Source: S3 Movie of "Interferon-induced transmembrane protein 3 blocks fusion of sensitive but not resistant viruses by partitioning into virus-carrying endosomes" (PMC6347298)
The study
The authors tag the interferon-induced membrane protein IFITM3, found mainly on late endosomes, with fluorescent proteins and follow single virus particles in living human lung A549 cells expressing it.

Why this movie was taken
It is part of a single-virus lipid mixing assay. Influenza A virus (A/PR/8/34) carries Alexa Fluor 647 on its surface proteins (red, reference for tracking) and the lipid dye SP-DiI18 in its membrane (green, loaded at a self-quenching concentration, so it brightens if diluted into another membrane). Blue is fluorescent IFITM3; the caption says the mNeonGreen version (imNG), though one related figure legend says mTFP1. Virus was bound to cells in the cold, then entry was started with warm buffer. Single merged three-colour panel; images were taken every 6-8 s. The printed clock runs from about 21.6 to 60 min. Playback is slowed to 0.2x for one stretch, and the authors add a white arrow. Scale bar 4.5 µm.

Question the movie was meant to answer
Does the virus's lipid dye signal change in a cell expressing IFITM3, and if so when, and where relative to the IFITM3 signal?

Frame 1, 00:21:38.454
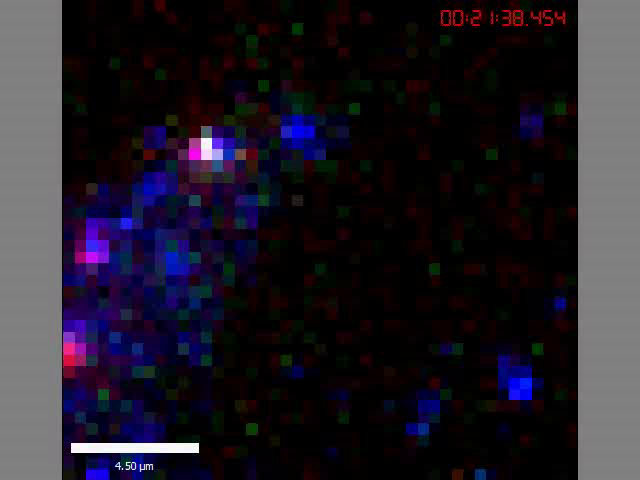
Influenza A virus enters lung cells by endocytosis. As the endosome acidifies, haemagglutinin refolds and pulls the viral envelope and endosomal membrane together. Their outer lipid leaflets mix first (hemifusion), and a pore then releases the viral ribonucleoproteins into the cytosol. IFITM3, which sits mainly in late endosomal membranes, is known from other work to restrict this virus, but blocking lipid mixing and blocking only the later pore are different mechanisms. SP-DiI18 tests the first step: if it spreads from the envelope into endosomal membrane it should dequench and brighten, while Alexa 647 on the surface proteins keeps marking the particle. Lipid dye alone cannot show whether a pore opens.

At about 21.6 min, IFITM3 is concentrated in scattered puncta, probably endosomes, over a weaker diffuse signal in part of the cell. One virus near the edge of that region carries Alexa 647 and clear SP-DiI18 signal and overlaps IFITM3. Two other Alexa 647-marked spots also overlap IFITM3 but show little SP-DiI18, as expected if their dye is still quenched, or if they took up little. The bright particle may already have dequenched or may simply be incompletely quenched; one frame cannot decide. With pixels of roughly 0.4 µm, overlap suggests, but does not prove, that the viruses lie inside IFITM3-bearing endosomes.

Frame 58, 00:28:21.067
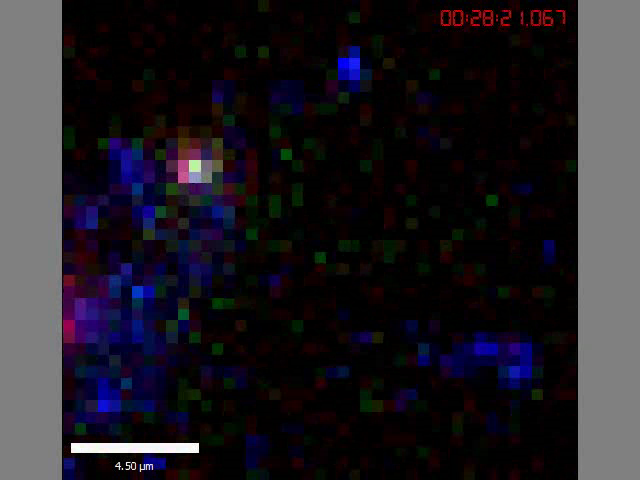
The virus travels with IFITM3 on its own compartment while its lipid dye begins, slowly, to gain on the protein label. SP-DiI18 summed over the particle rises by roughly 40% in seven minutes, mostly after about 26 min, while Alexa 647 stays level, so focus cannot explain it. Single frames flicker around this trend. A little lipid may be leaking into an endosomal membrane, or light may be bleaching some of the quenched dye and so relieving quenching; the rise is too small to call lipid mixing yet.

The particle moves almost 3 µm outward by 23.3 min, then returns toward the IFITM3-rich area by about 26.5 min, which looks like endosomal transport, probably along microtubules, although cell movement could contribute. An IFITM3 signal sits on the virus in nearly every frame, and stays there as a separate spot when a brighter punctum stands 1-2 µm away, as at 26.5-27.5 min. Such steady company over a moving path favours a virus inside, or firmly attached to, an IFITM3-bearing endosome, with the neighbouring puncta being other endosomes that come and go.

One dimmer-dye virus is no longer distinct after about 22.8 min. It probably left focus or the field, or moved toward its neighbour; its loss does not show fusion.

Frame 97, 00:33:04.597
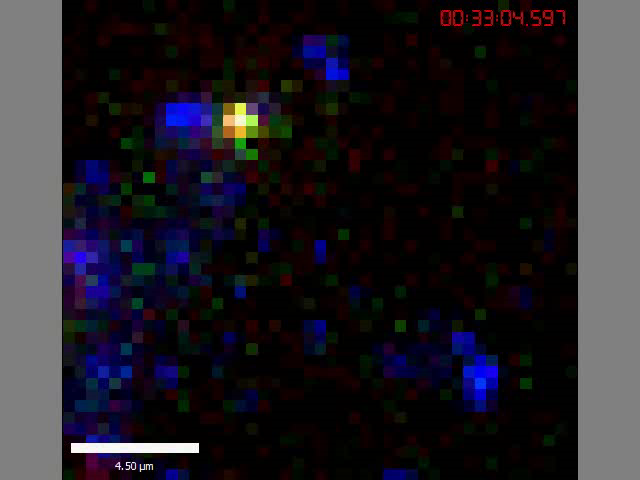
The virus keeps some IFITM3 of its own while another IFITM3 compartment docks and parts, and its lipid dye goes on gaining on the protein label. SP-DiI18 rises by about 70% between 28.4 and 33.1 min with Alexa 647 nearly level, a steady climb that now exceeds the frame-to-frame flicker. A slow transfer of viral lipid into the endosomal membrane is therefore likely to have started, although no sharp step marks it and partial bleaching of quenched dye could add to it.

From 29.3 min an IFITM3 punctum sits beside the particle, and from about 30 to 31.8 min IFITM3, Alexa 647 and SP-DiI18 share a core as the virus moves about 1.7 µm outward. At about 32.5 min the punctum is again separate, yet a weaker IFITM3 spot remains on the virus itself. They overlap once more at 32.7-33.0 min, and at 33.1 min the nearest strong punctum lies about 2 µm away. This fits a virus in an endosome with modest IFITM3 that repeatedly touches a richer one; one membrane with unevenly distributed IFITM3 is also possible.

The dye now extends slightly beyond the Alexa 647 spot, but movement between channel exposures could cause that offset.

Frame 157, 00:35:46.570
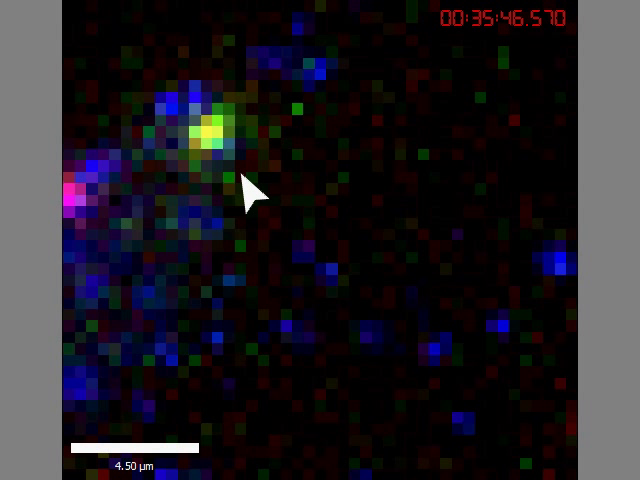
The virus goes through the steepest part of its lipid mixing: its haemagglutinin has probably joined the outer leaflet of the envelope to an endosomal membrane, letting SP-DiI18 dilute and dequench. The dye climbs by nearly half between about 33 and 35 min, to about 3.5 times its level at the start, while Alexa 647 summed over the particle stays level, so neither focus nor Alexa 647 bleaching explains the shift. It fades with distance about as steeply as Alexa 647 does, so it is held in a membrane too small to resolve. The onset is not sharp, continuing the earlier slow climb. In other work this dequenching also took minutes, with or without IFITM3, and antibody against the virus blocked it (PMC3974867).

IFITM3 on the virus falls to roughly half its earlier level as the dye rises, and is nearly absent for a few frames near 34.8 min. A stronger IFITM3 punctum stays close, swinging between edge contact and about 2 µm away, with overlap at 34.3 min. Nearby IFITM3 evidently does not rule out lipid mixing; whether the receiving membrane holds IFITM3 at that moment is unproven.

A second virus, clear from about 33.5 min, overlaps IFITM3 at times but shows little SP-DiI18, so that overlap alone does not create the lipid signal. Whether a pore opens remains unknown.

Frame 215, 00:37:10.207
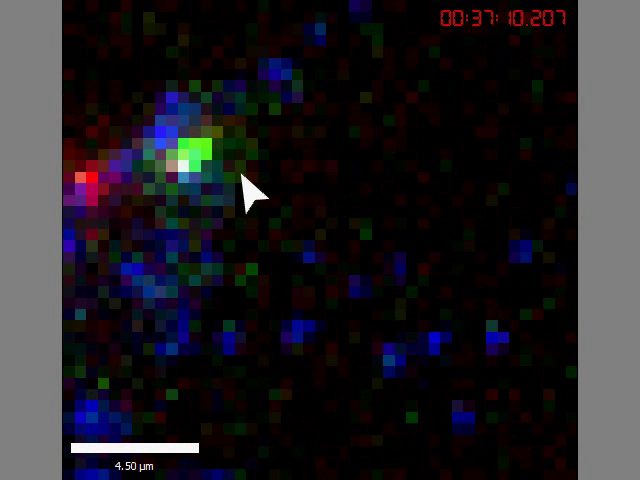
The lipid-mixing interpretation holds: SP-DiI18 keeps its new, higher level for another 80 s and changes little relative to Alexa 647, so the steep phase has eased. The dye remains in one compact spot, so it has probably diluted into one small endosomal membrane rather than spread widely through the cell. A small dip in both labels near 36.5 min is probably focus.

The virus has IFITM3 packed more closely around it, though no more in its core. The IFITM3 compartment flanks it at first, overlaps its core in some views between 36.1 and 36.5 min, and partly surrounds it at 36.9 min as the pair moves roughly 1 µm inward together. Such joint movement favours a shared or docked endosome over a chance crossing, and fits IFITM3 acting after lipid mixing, though no pore readout exists here.

At 37.2 min Alexa 647 and IFITM3 lie to one side of the brightest dye. This may be dye-bearing membrane extending from the particle, but movement between exposures could also produce it. The neighbouring virus, also near IFITM3, still shows little SP-DiI18.

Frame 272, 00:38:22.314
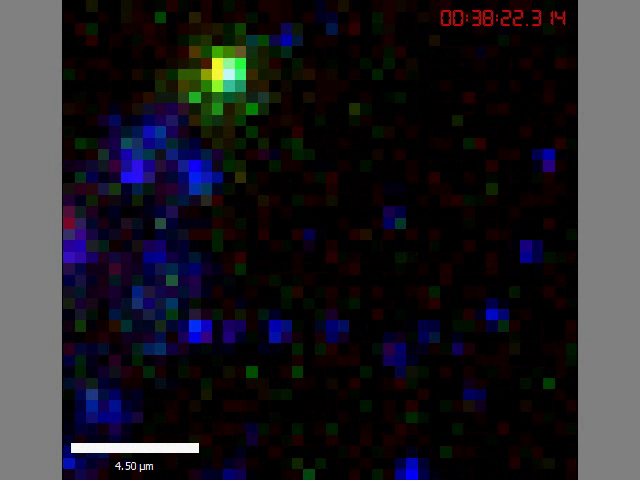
The virus leaves the large IFITM3 compartment while its lipid dye stays bright, so the membrane that received the dye is probably a small endosome of its own. IFITM3 still flanks the particle until about 37.8 min. Then the virus moves outward, about 3 µm in total over this interval, leaving the main IFITM3 clusters roughly 3 µm behind by 38.1 min, when its core holds very little IFITM3. SP-DiI18 travels with Alexa 647, and no comparable dye signal stays with those clusters.

This weakens my earlier shared-endosome reading: docking followed by separation now fits better, although IFITM3 could have been sorted away. From 38.3 min a clear IFITM3 spot overlaps one side of the core, probably because the virus has met another, outlying punctum.

The offset at 37.2 min was probably movement between exposures, since both virus labels share a core again afterwards. SP-DiI18 shows no new rise relative to Alexa 647. Alexa 647's persistence does not report whether a pore has opened.

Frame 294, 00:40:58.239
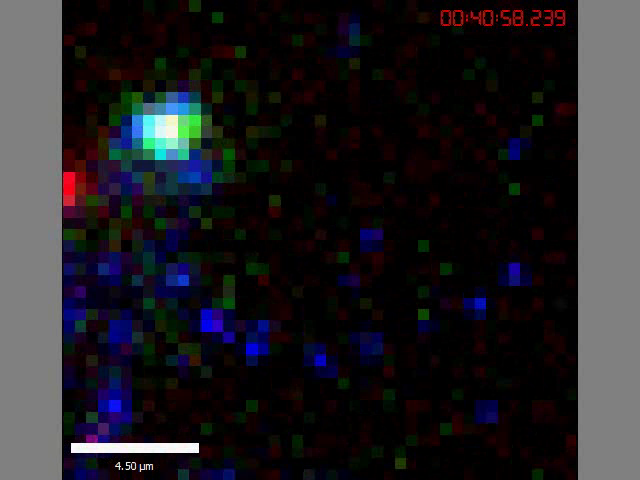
The virus's endosome returns to the IFITM3-rich area and now seems to stay with IFITM3, probably by docking or fusing with an IFITM3-bearing late endosome. The particle moves inward almost 3 µm within 30 s, a step that fits microtubule transport, then shifts only about 1 µm or less between views. IFITM3 first flanks it, but from about 39.7 min shares its core, and by 41 min also partly surrounds it. The separation I described at 38.4 min was therefore temporary.

SP-DiI18 was already bright before this closer association, so it cannot have triggered the first dye rise. The dye spot now looks somewhat larger, but Alexa 647 is strong too, so better focus could contribute and a second mixing step is unproven. Persistent dye beside IFITM3 would fit a virus held at hemifusion, but equally one whose pore has opened.

Another Alexa 647-marked virus, seen intermittently nearby, still shows little SP-DiI18, so bright dye is not general to viruses in this area.

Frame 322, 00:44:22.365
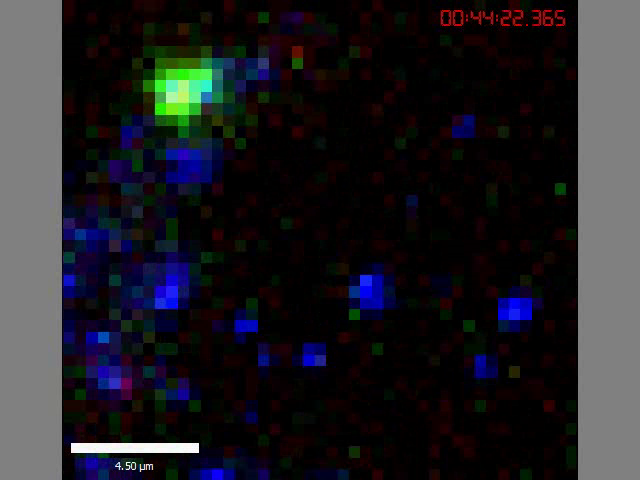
The virus's endosome pulls out of the IFITM3 compartment, so my reading that it had settled there by docking or fusing was premature. Between 41.0 and 41.4 min it moves about 2 µm inward with its dye, leaving the IFITM3 compartment behind as an elongated patch beside its former place. This brings it to within about 1.3 µm of another Alexa 647-marked virus, their edges overlapping, before they part by about 41.9 min. The neighbour takes away no clear SP-DiI18, so this meeting transferred little lipid.

IFITM3 then returns repeatedly through 44.4 min, mostly flanking the particle on changing sides and briefly sharing its core, as at 43.2 and 43.6 min. Repeated brief contacts between endosomes fit best, although uneven IFITM3 on one shared membrane could look similar at this resolution. SP-DiI18 stays compact and bright, and neighbouring IFITM3 puncta gain no clear dye even when they seem to touch, so their membranes are probably not mixing extensively.

From 43.3 min the virus moves about 2 µm along the direction in which IFITM3 puncta had been aligned, perhaps a shared microtubule track. SP-DiI18 dominates Alexa 647 more strongly at 44.4 min, but one frame cannot separate further dequenching from flicker.

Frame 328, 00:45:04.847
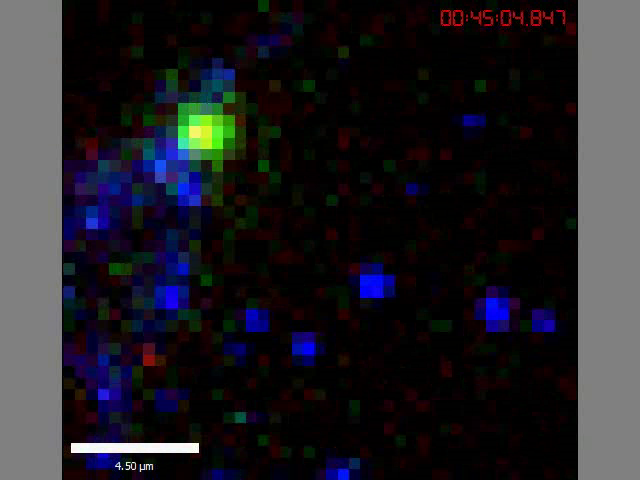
The virus makes another brief contact with IFITM3-bearing membrane and comes away with its lipid dye still bright, as in the repeated-docking reading. IFITM3 moves around the particle's edge until about 44.6 min and shares its core at 44.8-44.9 min. By 45.1 min it lies mainly beside the virus, which has moved about 1.5 µm from its 44.4 min position, mostly inward. A larger IFITM3 compartment, initially about 2.5 µm away, now almost touches it.

Alexa 647 is again prominent in the core, so the stronger SP-DiI18 dominance at 44.4 min was probably flicker, not further dequenching. The dye halo is broader around 44.8 min but compact again now, and adjacent IFITM3 membrane gains no lasting bright dye. This argues against extensive lipid exchange, though a small transfer could go undetected.

Well away from the virus, two IFITM3 puncta also come together and then appear as two again within about 40 s, so such encounters probably belong to ordinary endosome traffic and need no virus.

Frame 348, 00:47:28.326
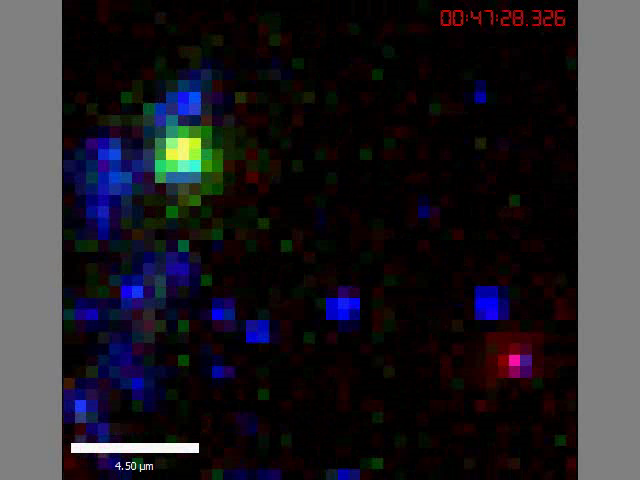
The lipid-mixed virus is now spending longer with IFITM3-bearing membrane, and its SP-DiI18 stays compact and bright. IFITM3 shares its core at 45.5 min, then remains at changing edges through 47.5 min, with membrane on opposite sides in several views. Apart from a shift of about 1.5 µm near 46.2 min, the virus moves little. Prolonged docking in an endosome cluster would explain this, as would patchy IFITM3 on one shared membrane, so the brief-contact reading is less secure. Neighbouring IFITM3 compartments still gain no lasting bright dye. Persistent dye cannot distinguish arrested hemifusion from an opened pore.

A separate Alexa 647-marked particle enters the edge of view at about 45.8 min, travels several micrometres, and at 47.5 min overlaps a small IFITM3 punctum that was already there. Directed transport is possible if it is one internalised virus. It shows little SP-DiI18, fitting quenched or scarce dye. Its broad halo suggests partial defocus, so this may be overlap in depth.

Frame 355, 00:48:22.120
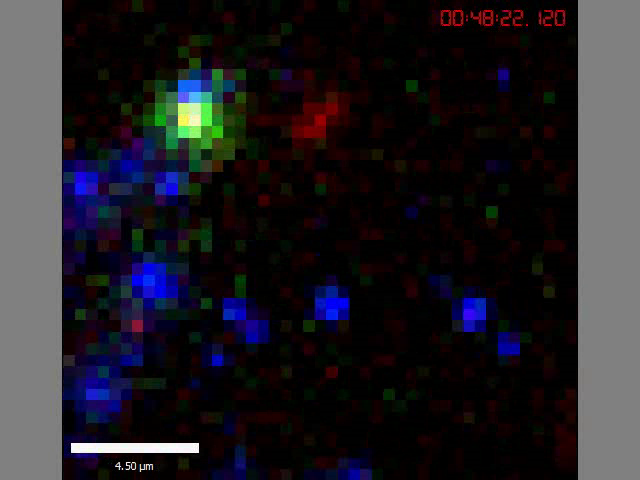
The lipid-mixed virus remains beside IFITM3-bearing membrane, with no new lipid-mixing step. It moves about 1.5 µm, mostly after 47.9 min, and IFITM3 moves with it: two patches flank it on opposite sides, overlap its SP-DiI18 signal most at 48.2 min, and one still abuts the core at 48.4 min. Moving together favours docking or a shared patchy membrane over a chance crossing, though similar pairings have come apart before. SP-DiI18 stays bright and Alexa 647 stays in the core; the halo's changing shape is within earlier flicker.

The second Alexa 647-marked particle leaves its IFITM3 punctum by 47.8 min, and the punctum stays behind, so that overlap was a brief contact or overlap in depth. The particle then follows a curved path of roughly 15 µm, at about 0.2-0.5 µm/s, ending 4-5 µm from the lipid-mixed virus. Motor-driven transport could do this, but its blurred signal also fits a virus loosely attached to, or drifting above, the cell. It still shows little SP-DiI18.

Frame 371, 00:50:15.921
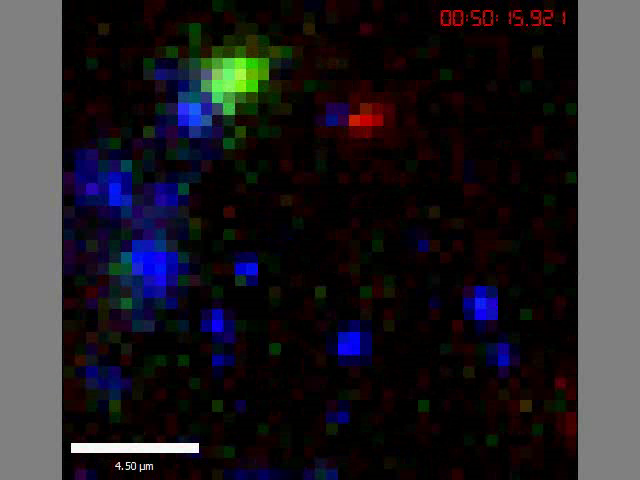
The lipid-mixed virus keeps its close association with an IFITM3-bearing compartment for about another 90 s, then begins to pull partly clear. IFITM3 shares its core at 48.7 and 49.3 min, but from 49.7 min lies mostly on the cell-interior side. By 50.3 min the virus has stepped about 1 µm outward, leaving the two centres nearly 2 µm apart with their edges still touching. This fits docked endosomes starting to separate, or one membrane stretching between two domains. SP-DiI18 leaves with the virus and the IFITM3 patch keeps no obvious bright dye, which argues against extensive lipid exchange. Alexa 647 is weaker relative to the dye now, but this resembles the reversible dip at 44.4 min.

The second Alexa 647-marked particle wanders back and forth by 2-3 µm, which weakens motor-driven transport and favours a loosely held or drifting virus. It is sharper at 50.3 min, probably nearer focus, beside a faint IFITM3 patch, still with little SP-DiI18.

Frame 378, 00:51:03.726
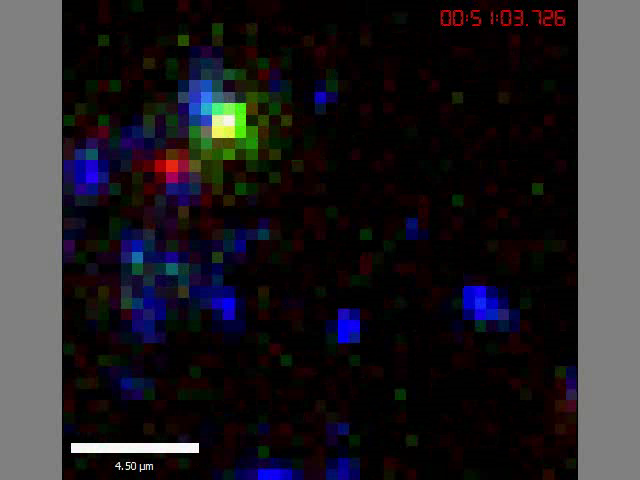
The lipid-mixed virus reverses its separation and is pressed against IFITM3-bearing membrane again, so my reading that the pair was pulling apart was premature. Within about 12 s IFITM3 overlaps the dye-bearing spot, and the virus moves about 1.5 µm inward over the interval. The IFITM3 patch then swings about a quarter-turn around the virus, from its inner toward its outer flank, while still touching the core. This fits two docked endosomes rolling around each other, or an IFITM3 domain moving over one membrane. SP-DiI18 stays bright without a new step, and Alexa 647 recovers in the core, so its recent dip was reversible.

The second Alexa 647-marked particle blurs, and what is probably the same particle reappears 4-5 µm away about 12 s later, close beside the lipid-mixed virus. It passes on, briefly overlaps weak IFITM3 and ends about 2.5 µm beyond, with no clear SP-DiI18 gain. The passage therefore shows no lipid exchange; motor transport and drift both remain possible.

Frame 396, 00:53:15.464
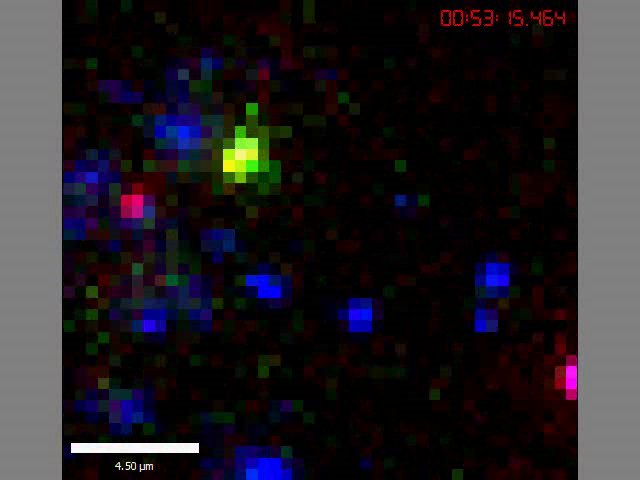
The lipid-mixed virus loosens its contact with the IFITM3-bearing compartment and keeps its dye-bearing membrane. IFITM3 shares its core until about 51.5 min and lies on the cell-interior flank from 51.8 min. By 53.3 min a narrow gap separates them, their centres about 2 µm apart. Docking and separation fit better than one patchy membrane, though this pair has re-joined before. SP-DiI18 stays compact and bright, Alexa 647 remains in the core, and the IFITM3 patch retains no lasting bright dye, so extensive lipid exchange is unlikely.

The second Alexa 647-marked particle moves about 3 µm away, then turns back partway and overlaps IFITM3 from 52.2 min in most views. That may mean it is inside an endosome, weakening the drifting-virus reading. A third particle, seen clearly from 52.2 min at the edge of view, coincides with strong IFITM3. Both show little SP-DiI18, so IFITM3 overlap does not itself produce the dye signal.

Elsewhere, an elongated IFITM3 structure resolves into two puncta by 52.6 min, through fission or the parting of touching endosomes.

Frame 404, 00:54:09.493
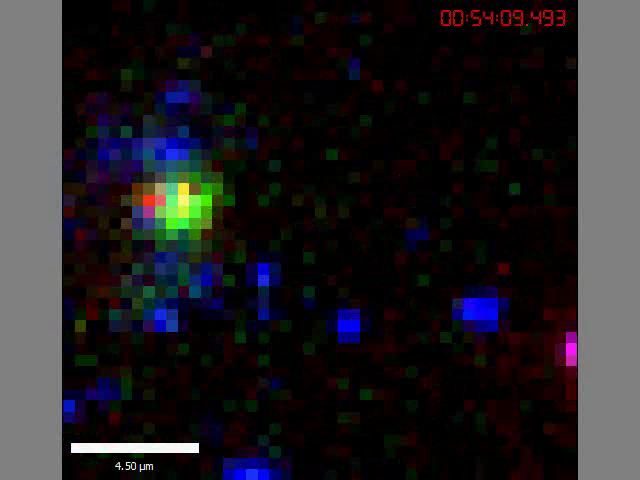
The lipid-mixed virus rejoins the IFITM3-rich area, so its latest separation was temporary, like the earlier ones. It moves about 2.5 µm inward, in a step of roughly 1.5 µm by 53.6 min, a near-pause, then a short final step, which fits intermittent microtubule transport. The same IFITM3 compartment touches it by 53.6 min and overlaps its edge, while SP-DiI18 shows no sustained change.

The second Alexa 647-marked virus moves little, so the lipid-mixed virus mostly closes the gap, from about 4 µm to 1 µm. Their signals now overlap at the edges, perhaps because their endosomes cluster or dock. SP-DiI18 at the second virus's margin is probably spillover from the bright spot; only dye kept after separation would suggest transfer.

Elsewhere, the two IFITM3 puncta that had resolved from one structure merge, part and merge again within a minute. That favours endosomes touching repeatedly over the fission I offered earlier.

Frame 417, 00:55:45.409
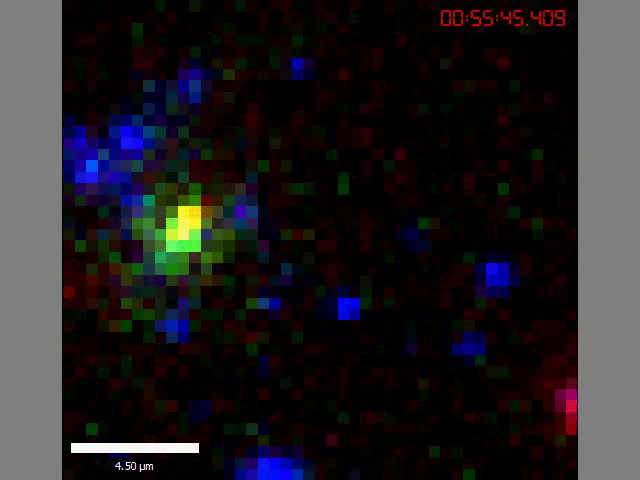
The lipid-mixed virus and the second Alexa 647-marked virus part, then meet again more closely, without detectable lipid exchange. By 54.7 min their centres are about 2.7 µm apart, and the second virus, overlapping weak IFITM3, keeps no clear SP-DiI18. The dye at its margin was therefore probably spillover, so touching at 54.2 min transferred little if any dye. By 55.1 min the separate Alexa 647 spot disappears just as Alexa 647 strengthens at the interior edge of the dye-bearing spot, and it stays prominent. The viruses have probably come within one resolution spot, perhaps in docked endosomes or one compartment; defocus of the second virus is possible.

SP-DiI18 remains bright without a new step. IFITM3 overlaps the dye-bearing spot's edge around 54.7 min, then the main interior clusters end more than 3 µm away, leaving only weaker IFITM3 at its margins.

Elsewhere, the recurring IFITM3 pair parts by 55.1 min and reaches about 2.5 µm apart, consistent with touching endosomes, though fission remains possible.

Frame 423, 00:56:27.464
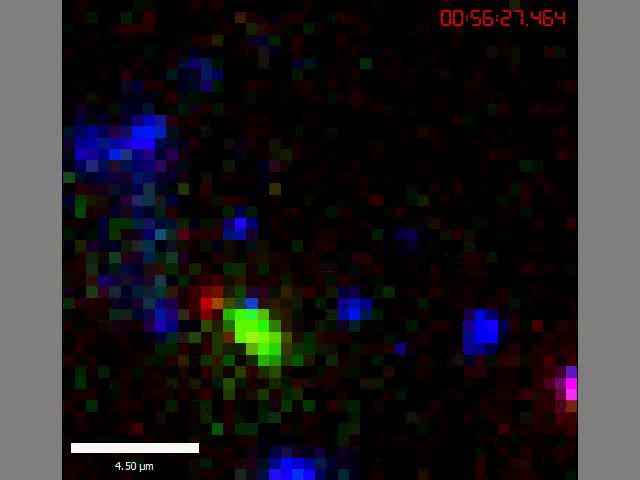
The dye-bearing membrane makes a fast outward run that pulls its SP-DiI18 away from much of the Alexa 647 signal. It barely moves until about 56.25 min, then travels nearly 4 µm in 12 s, about 0.3 µm/s and fairly straight, as expected of motor-driven endosome transport. The main IFITM3 clusters stay behind, although a little IFITM3 overlaps the leading spot's edge. SP-DiI18 remains strong, so this dye-bearing membrane does not depend on staying beside those clusters.

Alexa 647 first shifts to the trailing edge, then forms a spot nearly 2 µm behind the dye, with little SP-DiI18 of its own. The second virus is probably reappearing, which supports the earlier reading that both shared one resolution spot and exchanged little dye. Alternatively, dye-bearing membrane is leaving Alexa 647-marked envelope proteins behind; exposure lag during the run may exaggerate the gap.

The third virus again coincides with IFITM3 without clear SP-DiI18. Elsewhere, the parted IFITM3 pair rejoins by 56.2 min, again favouring endosome contacts.

